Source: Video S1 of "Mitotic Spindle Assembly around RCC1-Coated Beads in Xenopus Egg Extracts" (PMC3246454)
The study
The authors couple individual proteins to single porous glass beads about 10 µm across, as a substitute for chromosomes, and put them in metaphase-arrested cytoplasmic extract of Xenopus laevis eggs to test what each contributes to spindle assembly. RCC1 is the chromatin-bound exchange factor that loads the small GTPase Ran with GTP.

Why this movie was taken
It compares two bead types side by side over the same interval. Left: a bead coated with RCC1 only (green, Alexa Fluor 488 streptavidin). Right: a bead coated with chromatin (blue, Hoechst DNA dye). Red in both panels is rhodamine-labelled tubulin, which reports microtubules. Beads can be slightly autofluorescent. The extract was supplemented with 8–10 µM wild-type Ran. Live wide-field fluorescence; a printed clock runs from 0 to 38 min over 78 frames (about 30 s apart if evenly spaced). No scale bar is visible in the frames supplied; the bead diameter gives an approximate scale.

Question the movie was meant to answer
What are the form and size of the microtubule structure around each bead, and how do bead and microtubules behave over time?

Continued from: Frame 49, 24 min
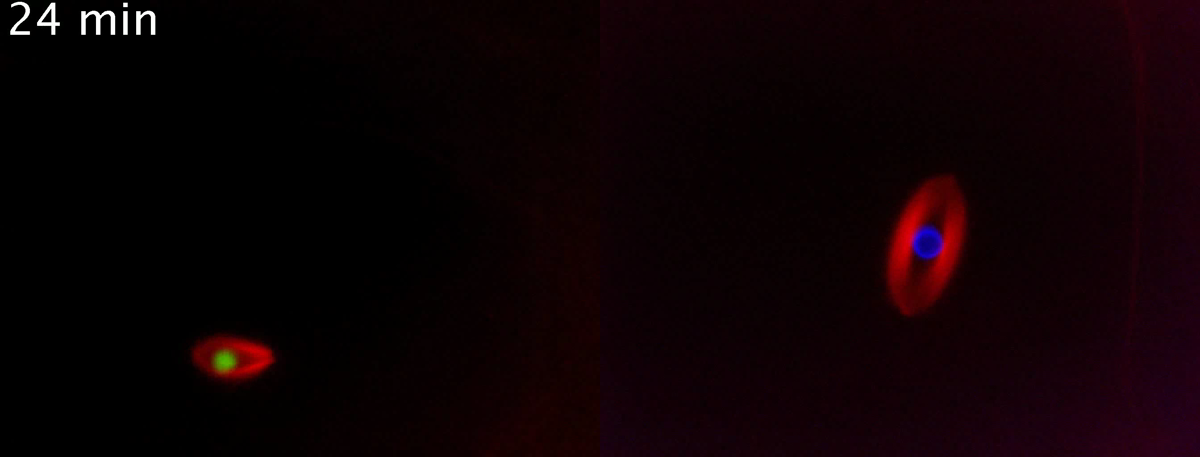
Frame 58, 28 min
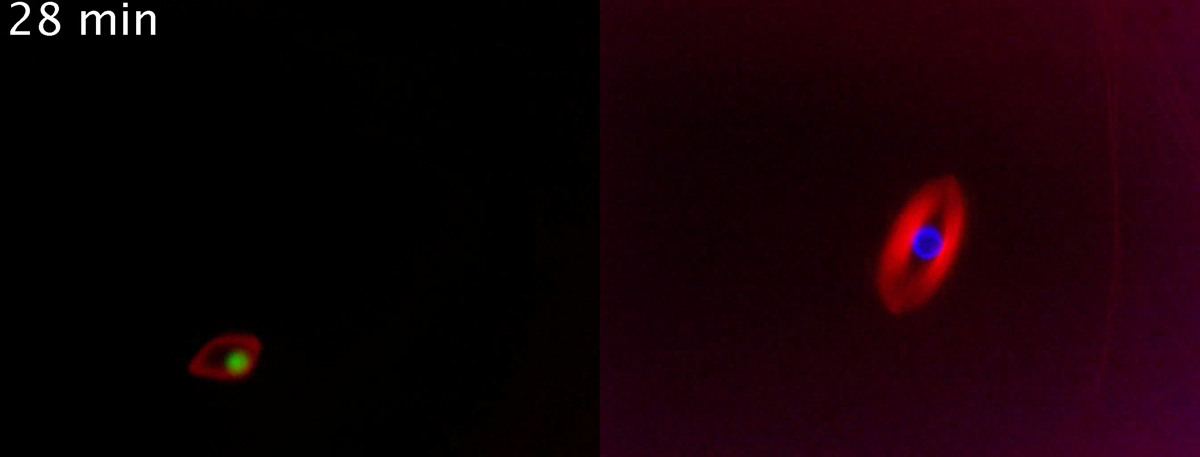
The RCC1 bead has completed another poleward visit and reversal. By about 25 min it closed to roughly 11–12 µm from the pole it was approaching, held there for about a minute, then crossed the middle at more than 5 µm per minute. It reached its nearest point to the other pole, about 12 µm away, near 27–28 min and has barely begun to draw back. The poles shifted much less along the axis, so the bead again moved through its array. Before it left, the cap beside it brightened and drew to a point, and during the crossing the half behind it was clearly brighter than the half ahead, which suits pushing from behind at least as well as pulling. It crossed off-axis, hugging one side with a bright edge bundle trailing behind it, which suggests that it follows edge bundles past the hollow core.

The vacated end narrowed once the bead left, and the array rocked by about 25° in the last minute. Its length has fallen by roughly a sixth since 9 min. Net microtubule loss is possible, but tilt or fading tips could contribute, and the dimmer tubulin may be partly illumination.

The chromatin spindle is twice as long on screen, but only about 1.3 times as long counted in its own bead's diameters, so the size difference depends on which scale applies. It rotated by about 8°, with its bead central.

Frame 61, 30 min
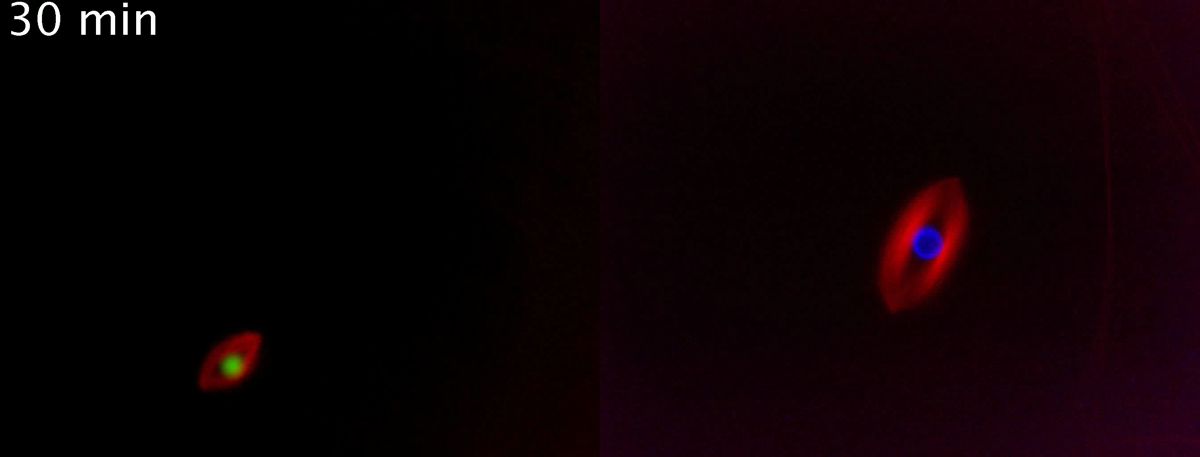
The RCC1 bead is back near the middle of its spindle, but this time largely because the spindle reshaped around it. The bead moved only about 3 µm, whereas the far pole swung round and drew in by about 10 µm and the near corner drew out, tilting the long axis by roughly 20–25°. The bead is now close to equidistant from the two poles, and overall length is little changed. It has turned back from about 12 µm off the near pole, much as on earlier visits to that end, so the reversal is no sign that it is becoming better held. Past crossings warn against calling this stable centring.

The corner beside the bead sharpened into a point and became the brighter end, while the hollow half shortened and partly filled. The bead is therefore again moving away from the denser microtubules. Motors regathering the ends, with nucleation around the RanGTP source, could produce this; focus or tilt could also make the core look fuller.

The chromatin spindle kept its length and central bead. Its dimmer tubulin accompanies darker surroundings, so microtubule loss is not established.

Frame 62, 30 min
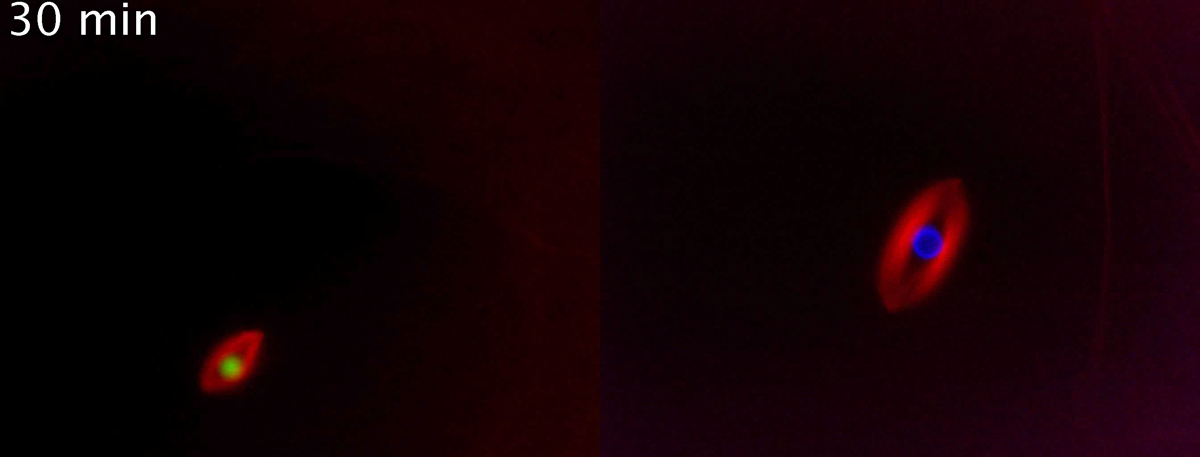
The RCC1 bead has slipped slightly off centre again, so its return to the middle does not yet look like stable centring. It now sits roughly 19 µm from the sharper pole and 15 µm from the other, compared with about 16–17 µm from each before. The bead itself moved only about 1 µm, close to the measurement limit, with small outward shifts of the tips making up the rest. This could be the start of another poleward pull, but one small step cannot show that.

The half the bead is leaving shows edge bundles converging on a point around a dark core. The partial filling I noted there was therefore brief or optical, and does not establish new nucleation around the centred RanGTP source. Tubulin signal rose in the array and in the distant extract together, which points to illumination rather than assembly.

The chromatin spindle kept its length, orientation and central bead.

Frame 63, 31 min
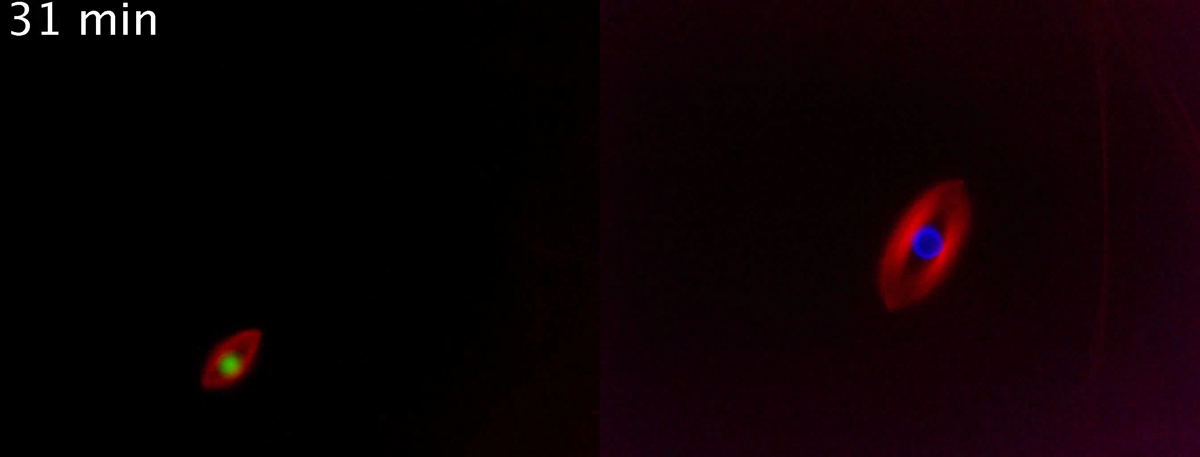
The RCC1 bead has paused slightly off centre, so the small slip in the last note has not yet grown into another poleward run. It remains about 19 µm from the sharper pole and 14–15 µm from the other. Bead and both poles shifted together by only 1–2 µm, so the bead is travelling with its array and not through it. Opposing poleward pulls may be roughly balanced here, but earlier pauses ended in fast crossings, and half a minute or so cannot distinguish balance from hesitation.

The edge bundles and hollow core persist in the longer half, though the core is less distinct. Tubulin signal fell in the array, but it fell at least as clearly in extract tens of micrometres away, which points to illumination or background rather than microtubule loss.

The chromatin spindle, still much longer, kept its length, orientation and central bead.

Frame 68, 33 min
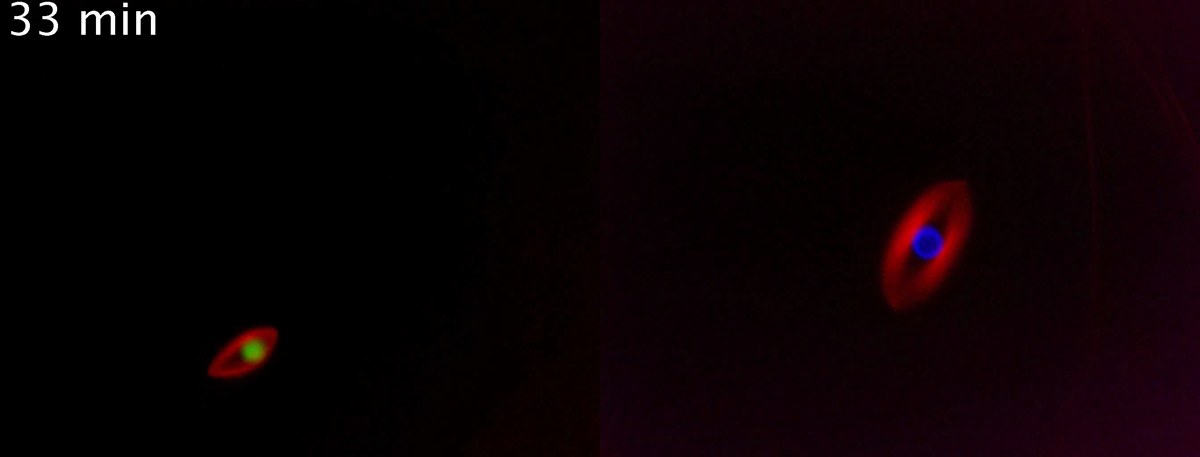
The RCC1 bead has ended its pause by crossing the middle of its spindle again. The drift toward the nearer pole before 31 min was therefore the end of a shorter swing, which turned back well short of that pole. Over roughly 2 min the bead's distance from the sharper pole fell steadily from about 19 to 13–14 µm, and it now sits 21–22 µm from the other. The bead travelled about 11–13 µm while the poles drifted 6–8 µm, so it moved through the array as well as with it. Slippage of about 3 µm per minute is slower than most earlier crossings, perhaps because the forces on its two sides are now more nearly balanced. Tubulin signal near the bead again became stronger on the side it is leaving, soon after it started to move.

The vacated half narrowed to a point around a hollow core while the approached end broadened, and the axis tilted about 10°. This again suggests motors gathering microtubules that the bead no longer props apart.

The chromatin bead stayed central. Its spindle also has dark pockets flanking the bead, so hollowness alone does not establish lost nucleation in the RCC1 array; simple obstruction by the bead could contribute.

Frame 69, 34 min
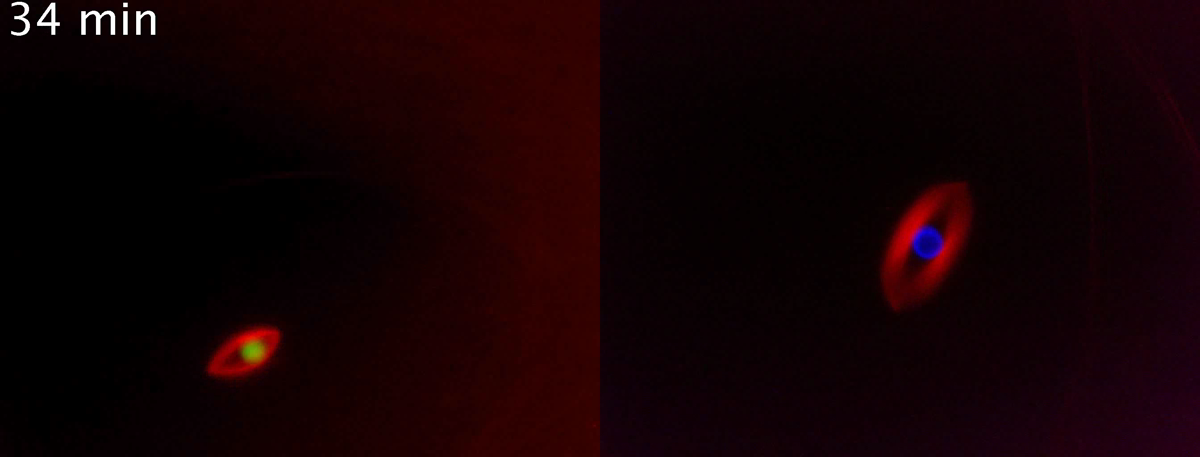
The RCC1 bead has paused off centre after its latest crossing, moving less than about 1 µm and staying roughly 14 µm from the pole it approached and 22 µm from the other. Poleward pulls and resistance may be briefly balanced here. This is farther out than the 10–11 µm at some earlier stalls, but earlier pauses also ended in reversals, so this one does not show a stable position.

Each tip seems to reach at most 1 µm further. Brighter illumination could reveal faint microtubule ends that were hidden before, so growth is not established. Tubulin signal rose broadly in extract far from the bead as well as in the array, which argues against new assembly driven by RanGTP. The edge bundles and hollow core in the longer half persist through this brightening, so low background did not create them.

The chromatin spindle kept its length, orientation and central bead.

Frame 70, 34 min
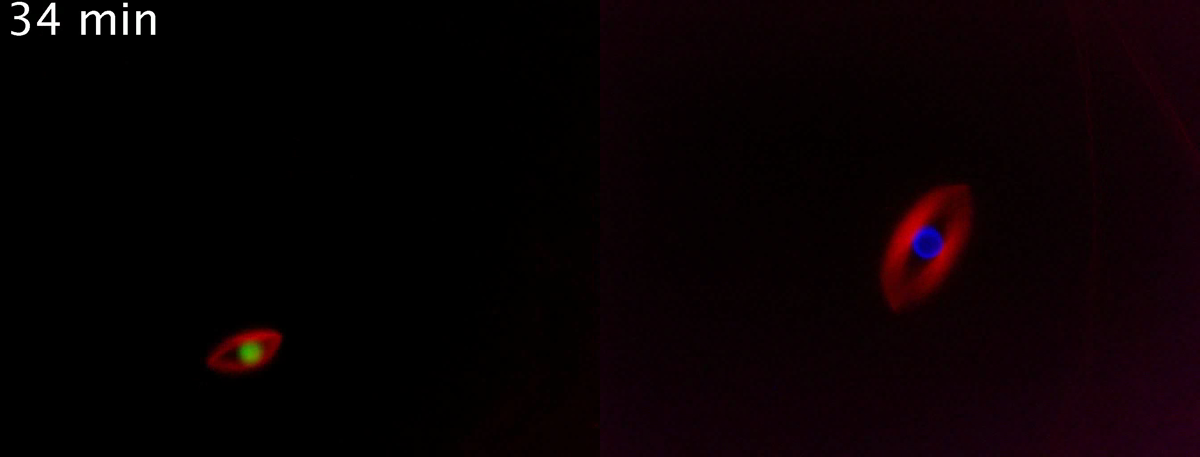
The RCC1 bead is edging back toward the spindle middle, which suggests that its pause off centre is ending in another reversal. Its distance from the pole it had approached grew from about 14 to 16 µm, while the longer side fell from about 22 to 19 µm. The bead itself moved only 1–2 µm, near the measurement limit. Much of the shortening came from the far tip, which swung round by a few micrometres and tilted the axis by about 8°. The end the bead is leaving now carries the stronger tubulin signal near it, so a push from microtubules gathered there is one possibility, with motors regathering the far end, but one small step cannot show a sustained run.

The hollow core and its edge bundles persist. Haze collapsed throughout the RCC1 extract, far from the bead, so the dimmer array does not establish microtubule loss, and a faint far tip could be partly hidden.

The chromatin spindle kept its length, orientation and central bead.

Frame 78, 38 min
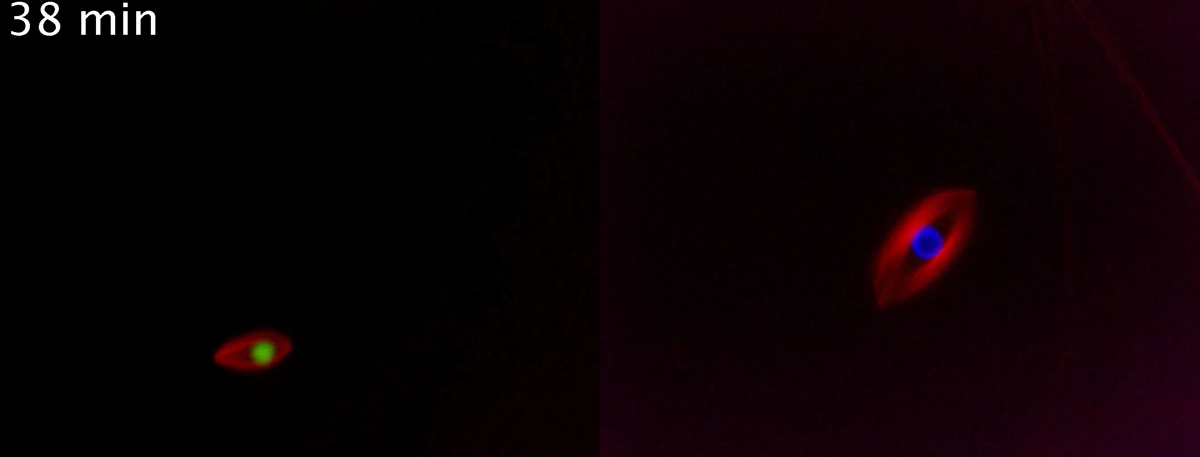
The RCC1 bead has crossed its spindle and come back, so the backward edging at 34 min was the start of a full swing. It slid at roughly 2–3 µm per minute to about 14 µm from the opposite pole, paused briefly near 36–37 min, then returned at about 5–6 µm per minute. It now sits about 13–14 µm from the pole it had left and 22 µm from the other. The poles moved only 2–3 µm during the return, so the bead moved through the array. On both legs the half behind the bead came to carry the stronger tubulin signal, consistent with pushing by microtubules that trail it, although alternating pulls by dynein are not excluded.

The approached end rounded around the bead, while the vacated one stayed pointed over a partly hollow core.

The chromatin spindle rotated about 8°, but kept its length and central bead. By the end of the movie, RCC1 has sustained a bipolar array without stable centring. Chromatin probably adds something that couples the bead to its microtubules and holds it. Chromokinesins are candidates; kinetochores are not needed, because DNA-coated beads without them stay at the equator in metaphase mouse eggs (PMC2664963). In a companion movie, a bead carrying RCC1 plus a non-motile kinesin also stays central, so simple tethering may be enough. One pair of beads cannot identify the factor, and their unequal size leaves open how much of the spindle size difference comes from chromatin.

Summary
In metaphase egg extract, RCC1 on a bead loads Ran with GTP. From other work, RanGTP frees assembly factors that nucleate and stabilise microtubules, which motors then sort and focus. Both beads already carry arrays at 0 min. The RCC1 array starts short and lopsided and becomes bipolar by 5 min. Its bead then fails to settle. It turns near one pole at about 8, 17, 25, 31 and 36 min, and near the other at about 13, 22, 28 and 33 min, usually moving at 2–7 µm per minute with pauses. Round trips shorten from about 9 to 5–6 min and the swings become smaller. The bead often outruns its drifting poles, so array drift does not explain this. From about 10 min, tubulin beside a moving bead is repeatedly denser behind it than ahead, and the balance flips around each reversal. This favours pushing by trailing microtubules over pulling from the half ahead, without excluding it. The array reshapes too: the approached end rounds and the vacated end narrows. The chromatin spindle lengthens early, rotates modestly and keeps its bead near the middle. Chromatin therefore probably adds position control beyond the Ran signal.

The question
The movie answers form and behaviour clearly for this pair. The RCC1 bead forms a bipolar spindle of about 40 µm (roughly 35–44 µm once bipolar), and oscillates between its poles. The chromatin bead stays near the middle of a spindle that grows from about 36 to 45–47 µm, mostly in the first 7–9 min. Relative size is uncertain. The chromatin spindle is 1.6–2 times as long on screen, but only about 1.1–1.3 times as long in units of its own bead, because its bead looks about 1.5 times wider. There is no scale bar and tilt is possible. The chromatin bead stays fixed in its panel, perhaps through image alignment, so whole-spindle drift cannot be compared. Cause is answered only partly: the movie identifies neither the force generator nor the chromatin factor, and one pair shows no variability. Companion movies help. An RCC1-only bead oscillates there too, and a bead with RCC1 plus a non-motile kinesin stays central.

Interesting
1. The bead moves away from the half with more tubulin, on every leg from about 10 min on. In a companion monopolar array the bead runs ahead of its microtubules with none visible in front. Microtubules built around a stalled RanGTP source may push it off. I am confident of the association, but not of the cause, because signal and motion change within about half a minute of each other. Inhibiting dynein, or kinesin-5 to stop sliding, while tracking bead, tubulin speckles and growing ends would separate pushing, pulling and transport.

2. Tubulin signal shifts toward the bead's new position one to two minutes into a stall, most clearly by 18 min. A moving RanGTP source may relocate assembly. Confidence is moderate, since focus and illumination vary and the brightest early signal is near display saturation. A RanGTP FRET sensor with EB1 comets in confocal stacks, compared with exchange-dead RCC1, would test this.

3. The vacated RCC1 end narrows as the bead leaves, while dark pockets also flank the central chromatin bead. The bead may wedge bundles apart mechanically. Confidence in the narrowing is fairly high, but low in its cause. Beads of different diameters with matched RCC1 activity, or beads moved magnetically, would separate obstruction from signalling.

